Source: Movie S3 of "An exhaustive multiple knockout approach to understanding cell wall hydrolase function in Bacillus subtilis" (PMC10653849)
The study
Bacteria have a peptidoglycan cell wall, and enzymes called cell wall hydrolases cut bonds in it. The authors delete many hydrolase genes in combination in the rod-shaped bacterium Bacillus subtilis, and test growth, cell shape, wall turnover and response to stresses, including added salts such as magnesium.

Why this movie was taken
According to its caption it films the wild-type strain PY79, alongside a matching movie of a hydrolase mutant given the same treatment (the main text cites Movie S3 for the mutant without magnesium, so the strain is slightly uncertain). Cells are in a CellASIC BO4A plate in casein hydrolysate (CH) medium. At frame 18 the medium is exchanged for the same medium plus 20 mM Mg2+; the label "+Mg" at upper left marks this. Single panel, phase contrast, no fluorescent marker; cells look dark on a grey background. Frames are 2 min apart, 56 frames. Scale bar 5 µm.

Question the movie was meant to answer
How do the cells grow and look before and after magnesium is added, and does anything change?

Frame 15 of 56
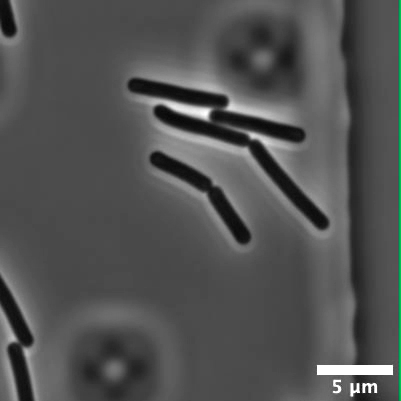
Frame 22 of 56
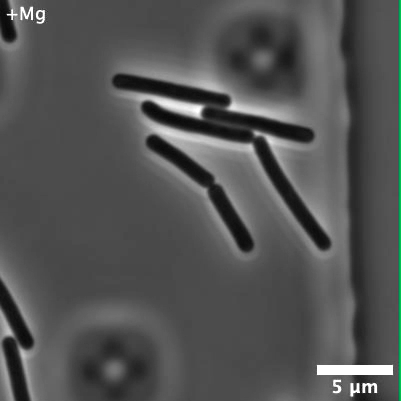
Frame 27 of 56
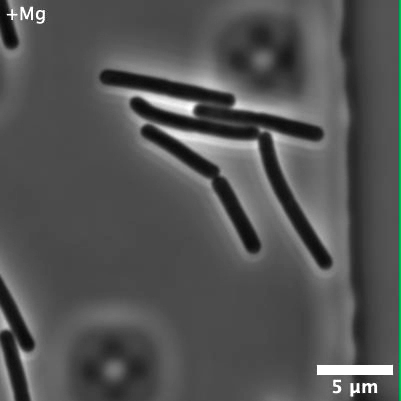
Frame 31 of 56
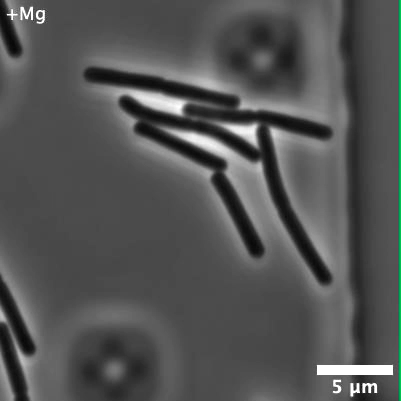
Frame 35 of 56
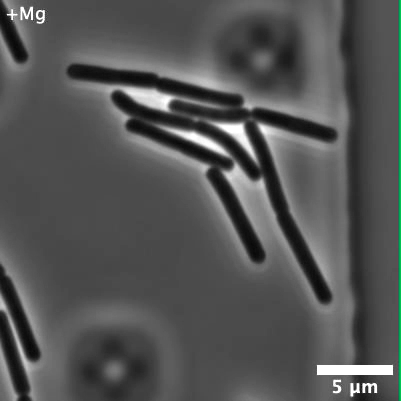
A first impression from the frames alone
Separate rods slow together within minutes of the switch to 20 mM Mg2+, then recover. Seen: the uppermost rod gains about 8% in the 4 min between frames 16 and 18, but only about 1% over the first 2 min after the switch. The group adds 1-3% in the first 4 min and is near baseline by frames 22-31, with no visible shrinkage, width change or lysis. Cells of different length and cycle stage slow together, which points to a shared external cause. Inference: Mg2+ may briefly restrain the endopeptidases that let the cylinder expand, until LytE/CwlO activity readjusts. A small turgor drop or the pressure and flow jolt of the exchange could do the same. My notes record a near-stop at the same frame in the matching hydrolase-mutant movie, which favours a cause not specific to one strain. The fast onset suggests a direct physical or enzymatic effect; the roughly 10 min recovery is long enough for a regulatory response.

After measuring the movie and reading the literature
Wild-type bacteria briefly stall when magnesium medium arrives
When the medium was swapped for one with 20 mM magnesium, all four rods or rod pairs that could be measured in one wild-type movie nearly stopped lengthening for about two minutes and returned to 80-95 % of their earlier rate within about ten to twenty; no magnesium-free swap was filmed, so the cause is untested.

The cause of this event cannot be decided from these movies: the test that would separate magnesium from the act of changing medium, a mock exchange, was not filmed. The event itself is real.

B. subtilis lengthens only as fast as its wall is opened by hydrolases and filled with new material, so a sudden stop is a sensitive sign of a wall, pressure or environmental disturbance. Before the switch, four tracked objects (two rods, two pairs; six cells) gain 2.7-3.5 % in length per two-minute interval. In the first interval after the "+Mg" frame, 4 of 4 gain only 0.2-0.6 %, 15 % of baseline. They then run at 63, 61, 75 and 89 %, and at 79-95 % up to frame 28. About five minutes of growth is lost without catch-up. Several thresholds and tip-to-tip distance agree, and focus, drift and background show no step.

Some measurements qualify this. Recovery is incomplete, most clearly in the lone pair. The first interval of the movie is also low in all four, though not nearly as low. One rod may narrow by 2 %. Both exchange movies show double growth at 30->31, so a frame was probably lost; irregular timing could deepen the trough but not create the later slow intervals.

In mutant movie S4, 2 of 2 objects slow one interval earlier. This is weaker support, since that strain has other low intervals, one before the switch. Movie S1, without exchange, has no dip, but it is another strain on agarose.

Magnesium acting on the envelope is plausible: it nearly abolishes LytE activity in vitro (Fig. 7B) and slows wild-type autolysis (PMC8782873). A jolt from the exchange is about as likely. Osmotic strength looks too weak: I estimate 40-60 mOsm, against about 1 Osm reported for a three-fold slowdown (PMC9437589). The first reader took the dip in both strains as evidence for a non-specific cause, but magnesium would also reach both. The WalR readjustment is untested.

The paper says magnesium has no effect on wild-type viability or growth. Figs 6 and 7 are overnight spots and enzyme assays, and the supplement repeats captions. Transient slowing after much larger osmotic shocks is known. What is left as new is a short near-stop at a mild magnesium exchange in one wild-type movie; I found no open paper describing it, in a limited search. A mock exchange is the next step.

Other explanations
(1) Exchange jolt (pressure, flow, brief cooling, different medium), about 38 %. For: exact coincidence, two strains, small pillar-drift reversal near frame 18, no mock exchange. Against: an 85 % stop is large for a small disturbance, and pillars and focus barely move; not excluded. (2) Osmotic upshift as main cause, about 10 %. 20 mM magnesium salt adds roughly 40-60 mOsm (my calculation; salt not named in the caption). PMC9437589 states that a 3-fold fall in B. subtilis elongation needs about 1 Osm and that a 0.74 Osm downshift changes surface 2-3 %; the first-interval deficit here is about 2.6 % of length, so elasticity alone looks about ten-fold too small. The possible 2 % narrowing of one rod would fit some contraction. (3) Irregular frame timing as sole cause, about 8 %. For: the clock is irregular at 30->31. Against: at least three further intervals are at 0.61-0.75 of baseline, and S4 slows at 17->18 while wild type is normal there. It may deepen the trough. (4) Focus or segmentation noise, under 3 %: four objects, several thresholds and tip distances agree. (5) Elastic Mg2+-driven contraction with normal growth underneath: could cover the first interval, not the gradual return.

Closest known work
Nearest: PMC9437589 (opened, passages): hyperosmotic NaCl shocks slow B. subtilis elongation, about 3-fold at about 1 Osm, with narrowing; same kind of transient, but other solute and far larger dose; it cites an earlier osmotic-shock study that I did not find. PMC8782873 (opened, passages): Mg2+ lowers wild-type autolysis and protects from added LytE; no acute single-cell elongation response to a Mg2+ step in those passages. PMC10653849 (source, opened): Mg2+ inhibits LytE in vitro and blocks the RLPA/cwlO mutant; says no growth effect in WT. PMC11279060 (opened, passages): 1 M sorbitol or 0.5 M NaCl disassembles MreB and slows extension. PMC13270295 (opened, passages): growth decline after teichoic-acid depletion. PMC7299342 (opened, searched for Mg): Mg only in buffers. LEFT AS NEW: a short near-stop at a mild 20 mM Mg2+ medium exchange in one wild-type movie described as normal growth.

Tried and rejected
Focus, drift or brightness step at 18-19: none of note. Threshold artefact: same dip at several thresholds and by tip distance. Short interval as full cause: rejected by later slow intervals and S4's earlier onset. S4 rod areas swing with threshold after a brightness jump at frames 21-22, so contour length was used. S4 left-chain first attempt failed on a crop limit and was redone. Single lower cells at low threshold too noisy. Literature searches did not return the original B. subtilis osmotic-shock paper.

